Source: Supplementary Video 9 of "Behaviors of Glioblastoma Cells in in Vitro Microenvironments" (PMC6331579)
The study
The authors culture four human glioblastoma cell lines (LN229, SNB19, U87, U251) in hollow micro-chambers moulded in collagen gel, and compare their shape, proliferation, migration and invasion. The same lines are also filmed on ordinary petri dishes as a conventional 2-D comparison.

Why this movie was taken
It is the 2-D recording for U87, on a petri dish on Day 1, with no collagen chamber and no drug treatment described. The cells express green fluorescent protein (GFP), introduced by lentivirus, so green marks the cells; no other marker is described for this movie. Single panel, no labels, clock or scale bar in the frames shown. The paper's migration time-lapses were taken on an inverted fluorescence microscope at 37 °C and 5% CO2, every 15 min for 12.25 h; it is not stated that this 60-frame file follows that schedule, so its timing is unsure. The line is identified from the caption and file order, not from a label in the frames.

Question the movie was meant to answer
What shapes do U87 cells take on a flat dish, and how, if at all, do their shape and position change over time?

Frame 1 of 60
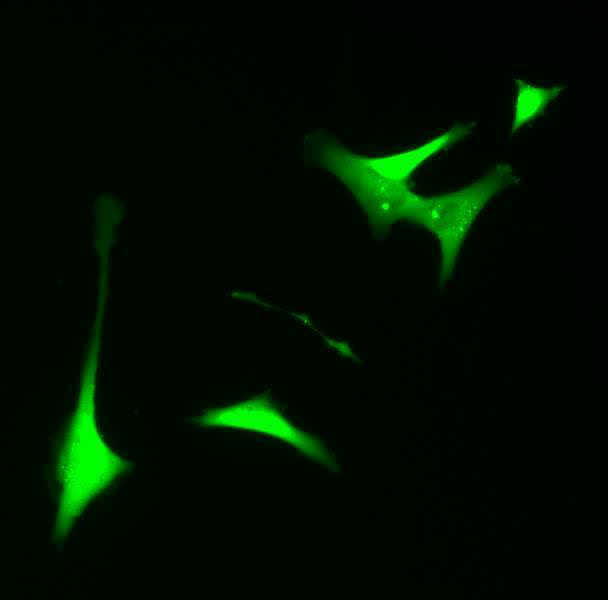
These U87 glioblastoma cells are spread on a flat dish, each pulled taut between a few points of attachment. GFP probably fills the cytoplasm, so it outlines each cell but does not show the machinery that shapes it. In other adherent cells, actin polymerisation pushes protrusions forward, integrin adhesions grip the surface, and myosin II contracts the body and frees the rear. The movie asks how that cycle plays out for U87 without the surrounding collagen.

The cells are elongated or angular, with inward-curving edges between their tips, the outline expected when contractile tension is held by anchored corners. One cell has a broad body and a very long, thin process ending in a widened tip; this could be a leading protrusion or a tail still stuck down, and only movement will tell. A nearby cell is a short, bent spindle. Three cells touch or overlap in a group, with a small triangular cell just apart from them. Two of the grouped cells are dim and hold bright puncta, possibly vesicles or GFP aggregates. Brightness varies with lentiviral expression and cell thickness. The thin, beaded strand lacks an obvious cell body, so it may be a very slender cell or a fragment left behind. No cell is clearly rounded for division.

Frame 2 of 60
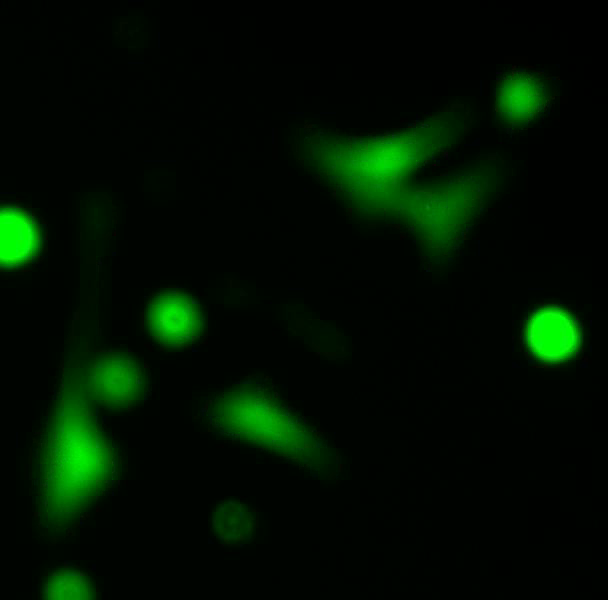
The spread U87 cells keep their places and broad outlines, so this interval shows no clear migration. The long-tailed cell, the bent spindle and the grouped cells still cover nearly the same ground, meaning their main adhesions probably held. Focus has shifted, so their softened edges, lost puncta and nearly vanished thin process and beaded strand cannot be read as retraction or loss of GFP. The small triangular cell now looks round; it may have pulled in its corners, but blur alone could do this.

Several GFP-bright round bodies now lie among the spread cells, none visible before. They are probably unattached or weakly attached cells, which round up when cortical tension is not opposed by adhesion, and which drifted in or came closer to focus. Spread neighbours did not produce them, since those cells are still in place. Mitotic rounding is unlikely for so many at once, and the central spots in some look like defocus rings rather than nuclei.

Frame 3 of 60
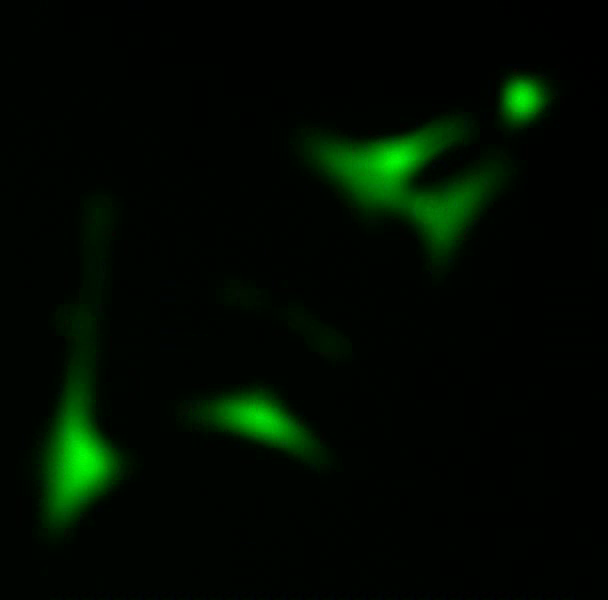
The spread U87 cells are holding on while the loose round cells have gone, which separates anchored from unanchored cells in this dish. Nearly all the round bodies that appeared last time vanish from their places within one interval, even the brightest; only one faint haze lies beside the long process, where none of them had been. That fits suspended cells carried past by medium, and makes the earlier "weakly attached" option less likely; attachment, death or lysis of so many at once would probably leave cells or debris behind.

The round cell beside the group is the exception. It keeps its place, so it is probably the small triangular cell, still gripping the dish. Focus remains as soft as before, and blur hides thin corners, so whether it has really pulled them in stays open.

The long process, the spindle's tapered end and the faint strand can be traced in their old positions, so they had not retracted. No spread cell has clearly migrated, so adhesion and contractile tension still appear balanced.

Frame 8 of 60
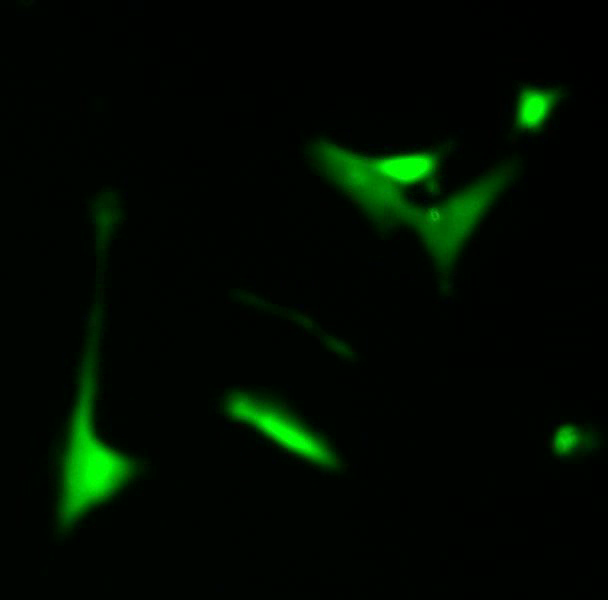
The spindle-shaped U87 cell is shortening from one end, the clearest shape change so far. Its tapered end toward the long-tailed cell withdraws and is now blunt, while the opposite tip barely moves beyond a small shift shared by all the cells. Adhesions at the tapered end probably weakened and myosin II contraction pulled it in; without advance at the other tip, this is not yet migration. A round body beside that end came and went within about a frame, raising the local GFP signal by about two-fifths before it fell back, so it was a passing suspended cell rather than a bleb of the spindle's own cytoplasm.

In the group, the brightest cell first gathers into a compact mound and then spreads again as a lens, with a thinner arm and a small new spur on its free flank, suggesting that it is redistributing its cytoplasm over or beside its dimmer, anchored neighbour. The small cell again shows corners as focus recovers, so blur probably made much of its earlier roundness. The long-tailed cell keeps its process and widened tip, with no clear net migration. Another rounded body, now two-lobed, has appeared apart from the spread cells; whether it attaches remains open.

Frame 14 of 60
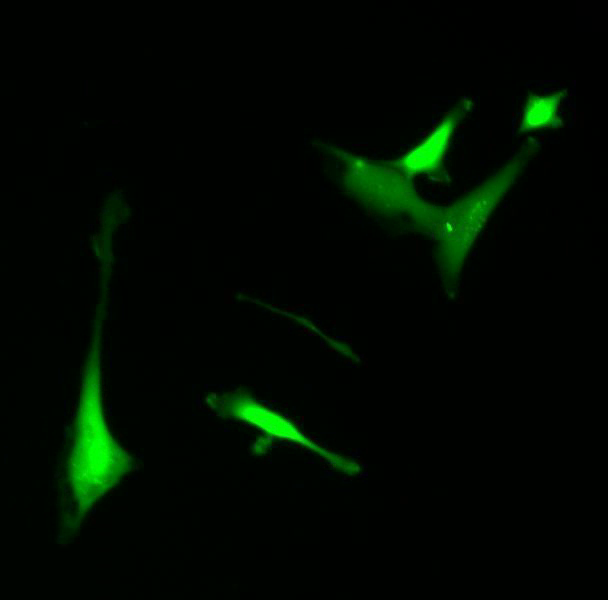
The brightest cell in the group is polarising away from its dim neighbour. Its free end repeatedly puts out and withdraws a thin, ruffled pad, while a smaller protrusion comes and goes on its other flank. The free end then lengthens into a narrow arm and the body swings and shifts behind it, as expected if actin-driven protrusions gain adhesion and myosin pulls the body after them. It still touches the neighbour, so this is only the start of displacement.

The spindle cell protrudes at both ends and from one flank, and its blunted end has re-extended. The withdrawal I stressed earlier was therefore one phase of back-and-forth probing, and the body barely advances.

The long-tailed cell's cytoplasm shifts modestly toward its process as the opposite corner thins. Small lobes at the process tip favour an active front over a stuck tail. The small cell's clear corners confirm adhesion, the strand remains inert, and the two-lobed body left without attaching.

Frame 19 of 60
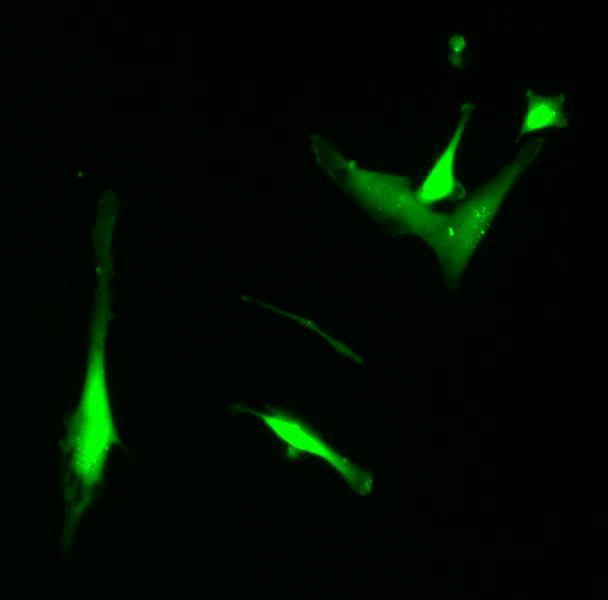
The bright grouped cell reverses: its body slides away from the free arm that led it last time and into the crook between its two dim neighbours, while that arm stays put and thins like a trailing tail. It briefly spreads along one neighbour, lets go on that side, then ruffles on the flank facing the crook, so the front has probably moved to that flank. A narrow cleft opens and closes between the dim cells, confirming two bodies in shifting contact. The outer one fans its thin tip into a ruffled pad.

The long-tailed cell shifts its cytoplasm into the base of its process as its side corner retracts. Its process tip has not advanced, and its rear is left ragged and still attached, so contraction is probably outpacing adhesion release there.

The spindle shortens at both ends, re-extends, then thins behind and widens ahead, shifting modestly away from the long-tailed cell. The small cell stays anchored; suspended round bodies still drift past.

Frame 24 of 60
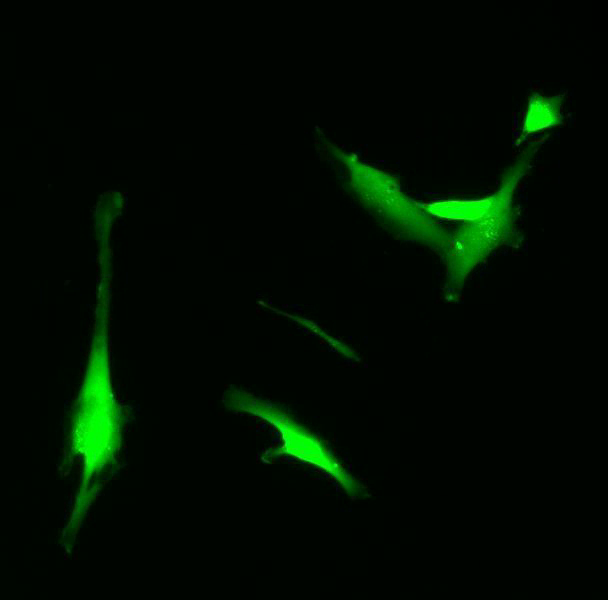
The bright grouped cell commits to its turn: its trailing arm retracts almost completely in one step, probably because the tip adhesion failed and stored contractile tension pulled it in. The cell first becomes a compact triangle, then spreads sideways until it bridges the two dim cells as a thin, taut bar, and finally shortens and thickens toward the puncta-rich neighbour. That sequence suggests it pulls between contacts at both ends, with the outer-cell end yielding, though whether it grips its neighbours or the dish beneath them is unclear.

The puncta-rich cell withdraws its lower corner, then rebuilds it as a narrow process with a small pad, while its far flank ruffles. The spindle alternates which end is broad and adds a hooked side protrusion, so the polarity I described last time did not persist. The long-tailed cell extends and withdraws a flank pad, and its rear fills back into a tail instead of releasing; its body barely moves. The thin strand, unchanged until now, shortens by about a tenth from one end, so it is under tension or still part of a living cell.

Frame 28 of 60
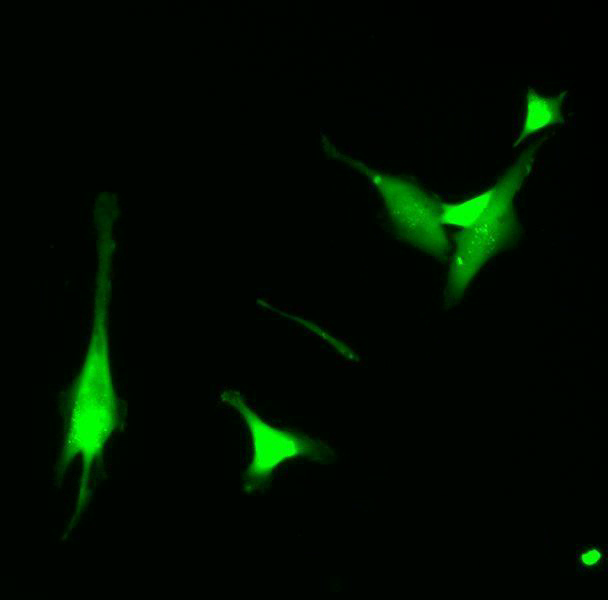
The spindle cell repolarises, turning its hooked side protrusion into a main arm and becoming three-pointed. The hook first spreads into a ruffled pad and the body shifts toward it while both original ends thin. The end farther from the long-tailed cell then retracts almost completely in one step, leaving a crescent with small lobes, probably ruffles or retraction blebs. A new, faint sheet spreads on that side by the next frame. Probably the side pad gained adhesion and drew in cytoplasm until the old end's adhesions failed under myosin tension.

The outer grouped cell moves its body toward the crook and draws its far side into a thin tail. The bright cell slides over or beside the puncta-rich cell, then spreads back to its outer neighbour as a cleft opens below, so the yielding contact I described was temporary.

The long-tailed cell extends and withdraws another flank pad; its rear narrows into prongs, without clear body migration. One round body barely moves between the last two frames and may be settling.

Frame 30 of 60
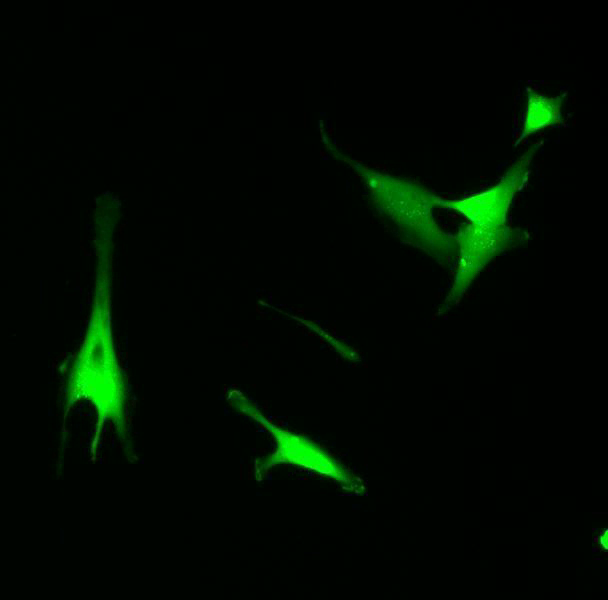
The spindle cell turns its newest protrusion into a front and moves its body: the faint sheet spreads into a ruffled lamella, and the thick cell body slides into that side, away from the long-tailed cell. The arm behind it withdraws as the sheet grows, and the arm facing the long-tailed cell thins. Both rear sites then put out small ruffled pads, so protrusion is not confined to the front and the move could still reverse.

The long-tailed cell lets go at its rear and moves its body for the first time. Its flank pad first spreads and ruffles. Then the central tail pulls in sharply, the pad gives way to a slender prong, and the thick rear edge of the body jumps toward the process by about an eighth of the cell's starting length in two frames, while the process tip stays fixed. Concave arcs between the prongs fit myosin tension against remaining adhesions. The dark oval in its body could be thin cytoplasm, a vacuole or the nucleus.

The bright grouped cell moves onto or alongside its puncta-rich neighbour, leaving a thin bridge to the outer cell as the cleft opens. The round body shifts toward the field edge, weakening my suggestion that it was settling.

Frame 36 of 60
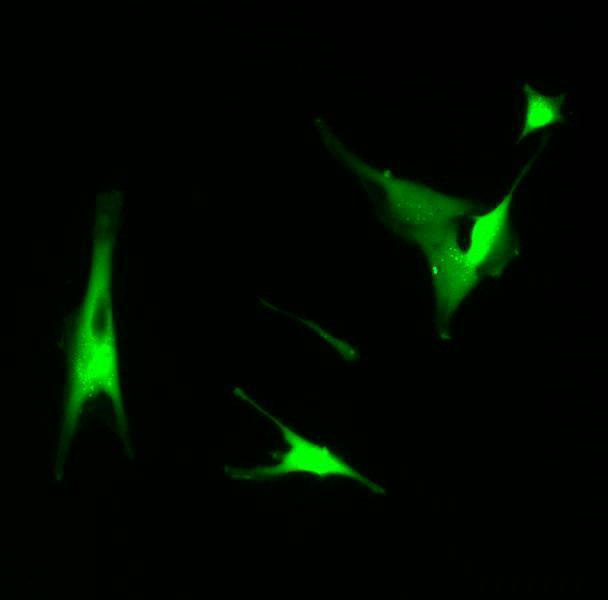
The long-tailed cell frees more of its rear and then pauses: its central prong shrinks to a stub and disappears within two frames, leaving a smooth arch between two side prongs that hold. Myosin tension probably broke the weakest adhesion first. The body edges on toward the process as the prong goes, then stands almost still, as expected if the two remaining prongs balance the pull. The dark oval travels farther than the body does and lengthens, so it is probably a discrete body, either a nucleus or a vacuole, rather than thin cytoplasm. The process tip hardly advances.

The spindle cell's move stalls. Its front ruffles shrink and the front re-extends as a narrow arm, while its rear pads spread, withdraw and regrow out of step. It ends three-pointed with little net displacement, suggesting that its protrusions compete without one dominating.

The bright grouped cell first spreads along the puncta-rich cell's existing arm toward the small cell, where overlap hides which cell owns the tip. It then slides its body the other way along its neighbour, and only a taut thread remains on that path; the puncta-rich cell has withdrawn its arm or left it behind. The puncta-rich cell shifts under or beside the outer cell, and the cleft narrows to a slit.

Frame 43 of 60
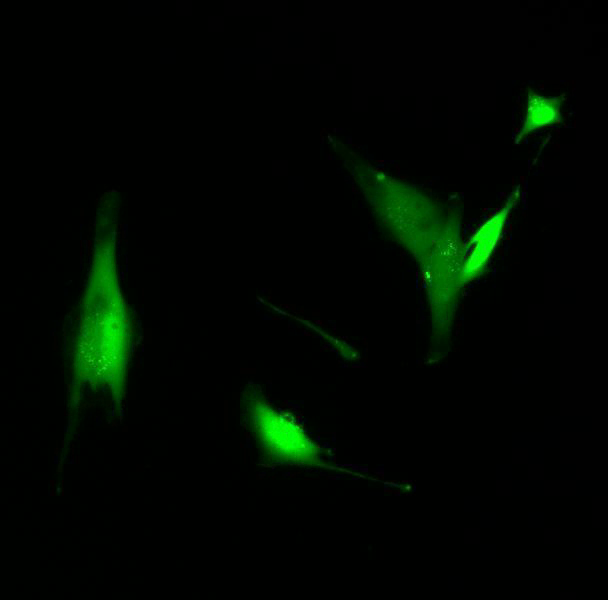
The spindle cell reverses polarity, as the stalled competition between its arms resolves. The two arms facing the long-tailed cell alternate, one shrinking as the other grows. A sheet then spreads between them and the body moves in behind it, turning the former front into a long, thin tail. That tail's tip advances, withdraws and advances again, ending farther out than it began, so it was still extending and gripping rather than simply being left behind.

The bright grouped cell bunches over the puncta-rich cell, then rapidly redistributes its cytoplasm along its arm up to the small cell. It recoils next, leaving a thin, detached-looking thread beside the small cell. That fits contraction pulling the arm in while its tip adhesion held. The puncta-rich cell lengthens at both ends as the outer cell draws in its tail.

The long-tailed cell shortens one rear prong and thins the other to a thread, while small spikes interrupt the arch between them. Its body widens toward the process and spreads thin lamellae along its flanks, and the dark oval fades to a faint patch, yet the process tip stays put.

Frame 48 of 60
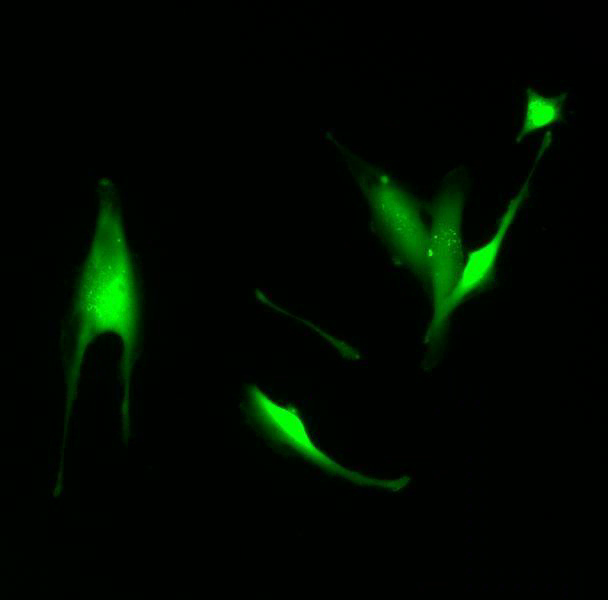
The long-tailed cell moves its body again after its pause. Its ragged rear snaps inward to a sharp notch within about one frame, then opens into a smooth arch as the body, its puncta and the faint dark oval travel toward the process by about a tenth of the cell's starting length. The process tip gains only a little, so contraction probably drives the move more than protrusion. The rear still holds: the shortened prong re-extends with a small pad and the thread thickens, so new or surviving adhesions there take up the load as the body leaves.

The spindle's new polarity fades. Cytoplasm refills its thread-like tail, which ends in a small widened pad, while the body stays almost in place.

The bright grouped cell re-extends along the thread until its arm nearly reaches the small cell. The thread was probably a still-attached tether or adhesive track. Its other end lengthens along the puncta-rich cell, leaving it stretched between the two. The puncta-rich cell broadens its upper end as the outer cell's body narrows and a cleft opens between them.

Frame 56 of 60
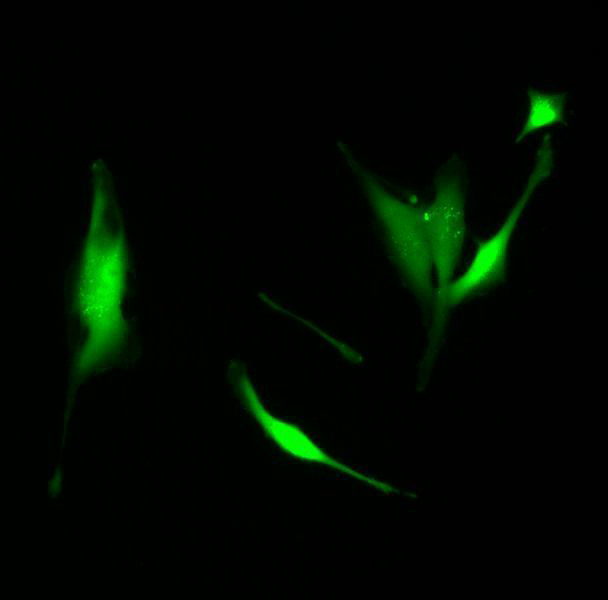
The long-tailed cell stops advancing and rebuilds the rear it had been emptying. The body gains a little more while its arch deepens. Then a thin sheet fills the arch from the body within about one frame, leaving a slit beside the shorter prong, and the body holds its place. That prong thins to a thread and is gone two frames later, as the sheet fans out on its side. Actin-driven spreading probably took over the load there, while the prong's last adhesion failed or the sheet absorbed its base. The other prong holds, with a widened tip, and the process tip finally advances modestly. The dark oval, clearer again, now lies at the process base, having kept ahead of the body.

The bright grouped cell spreads a pad at its arm tip beside the small cell, loses its hold there in one step, leaving faint beads, and regrows to the same place within two frames. Meanwhile it withdraws its lower end from along the puncta-rich cell and thickens toward the small cell. The repeat favours a retained tether or adhesive track. The puncta-rich cell carries its puncta toward its broad end as its tail thins and lengthens; the outer cell slides toward the crook.

The spindle draws its side sheet into a longer, narrower arm while its body slips toward the tail, which spreads a pad, then tapers. It becomes roughly bipolar without a lasting front.

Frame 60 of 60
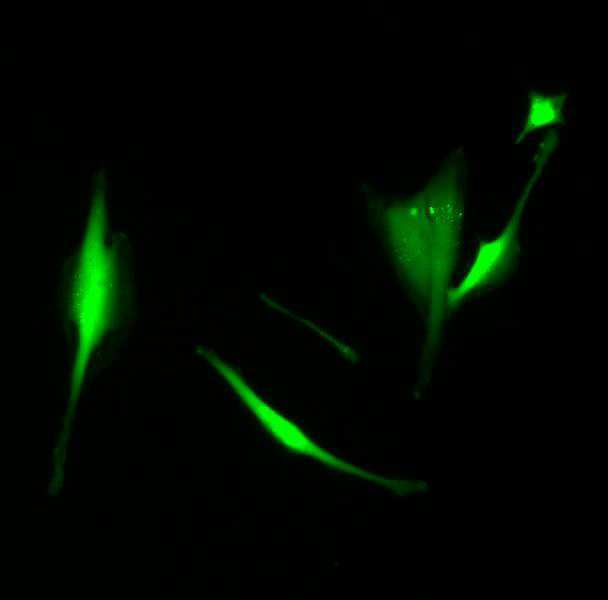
The long-tailed cell resolves its broad, multi-cornered body into a spindle, so the rear it rebuilt was temporary. Its rear sheet narrows over about two frames as cytoplasm gathers along the axis and refills the surviving prong. The process tip draws back slightly, undoing some of its advance, while very thin lamellae fringe both flanks. Probably myosin tension along the axis concentrates the thick cytoplasm while actin spreads the margins. The dark oval is no longer distinguishable.

The spindle lengthens at both ends: its arm toward the long-tailed cell ruffles at the tip, extends and straightens, then the opposite tail spreads a pad. Its body shifts only slightly, as expected if opposing fronts balance.

The outer grouped cell retracts its thin tail and broadens against the puncta-rich cell, narrowing their cleft to a line. The bright cell spreads a faint flank sheet while its arm stays beside the anchored small cell.

Across the movie, all but the small cell change shape repeatedly. Reversing polarity returns the spindle and the puncta-rich cell close to where they began, but the long-tailed and bright cells' bodies end well away from their starting places.

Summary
U87 cells on a dish behave as contractile bodies held at a few adhesion sites. Probably actin extends pads, integrins grip and myosin II pulls; GFP shows only the resulting outlines. Timing is unsure, so times are frame numbers.

Early on (frames 1–8) the spread cells keep their places, apart from shape changes in the spindle and bright cells, while unattached round cells drift past. From frames 14–28 the cells repolarise: the bright grouped cell reverses, snaps in its arm and enters the crook between its dim neighbours, and the spindle cell turns a side protrusion into an arm. The spindle advances, stalls, then reverses by frame 43 and ends as a long bipolar cell, its body displaced little. The long-tailed cell's body moves along its process in two bursts (about frames 28–32 and 44–50), each as its rear yields, with a near-standstill between (33–39) and none after frame 51. The bright cell passes to the far side of its puncta-rich neighbour by frame 43. That neighbour itself moves away and returns.

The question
The movie answers this partly. U87 cells are spindles, triangles or multi-pronged bodies with concave edges, often with long thin processes (frames 1, 28, 60). Most switch between these shapes: the spindle cell goes from short and bent (1) to rod-like (8), three-pointed (28), long-tailed (43) and bipolar (60), ending about 1.6 times its starting length. Position changes vary: the small cell is nearly stationary, the spindle and puncta-rich cells end close to where they began, the long-tailed cell's body travels nearly half its starting length, and the bright cell's about its own starting length. No division was evident, although rounded cells split in place in the first few frames of the paper's LN229 dish recording. With about six cells, no scale bar or clock and early defocus, the movie cannot give speeds or show that this is typical of U87.

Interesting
1. The long-tailed cell's body moves in bursts while its process tip shifts by less than a tenth of the cell's length and its rear by about a sixth, a side prong replacing the original tail (frames 1, 30, 33, 49, 60). This resembles saltatory neuronal migration, where a process extends and the soma then translocates [PMC7490296], and the myosin II-dependent movement described for glioma cells in brain [PMC5293275]. I am confident of the movement, but not of the mechanism. Nuclear and myosin labels with blebbistatin would test it.

2. The bright cell starts against the outer cell and ends beyond the puncta-rich cell (frames 1, 28, 43). It may cross over, under or around it, suggesting weak contact inhibition, which in neural crest requires N-cadherin [PMC5536867]. The change of sides is clear; the route is not. Confocal stacks with membrane and N-cadherin labels, then N-cadherin knockdown, could resolve it.

3. The bright cell's arm repeatedly thins or recoils from beside the small cell (frames 36, 42, 53) and returns to the same place (41, 48, 55), along a path first held by the puncta-rich cell's arm (1–33). A tether or adhesive residue may guide regrowth, or the small cell may attract it. The repetition is clear, but confidence in any cause is moderate to low, from one cell. Membrane and integrin imaging, with laser cutting of the thread, would separate these.

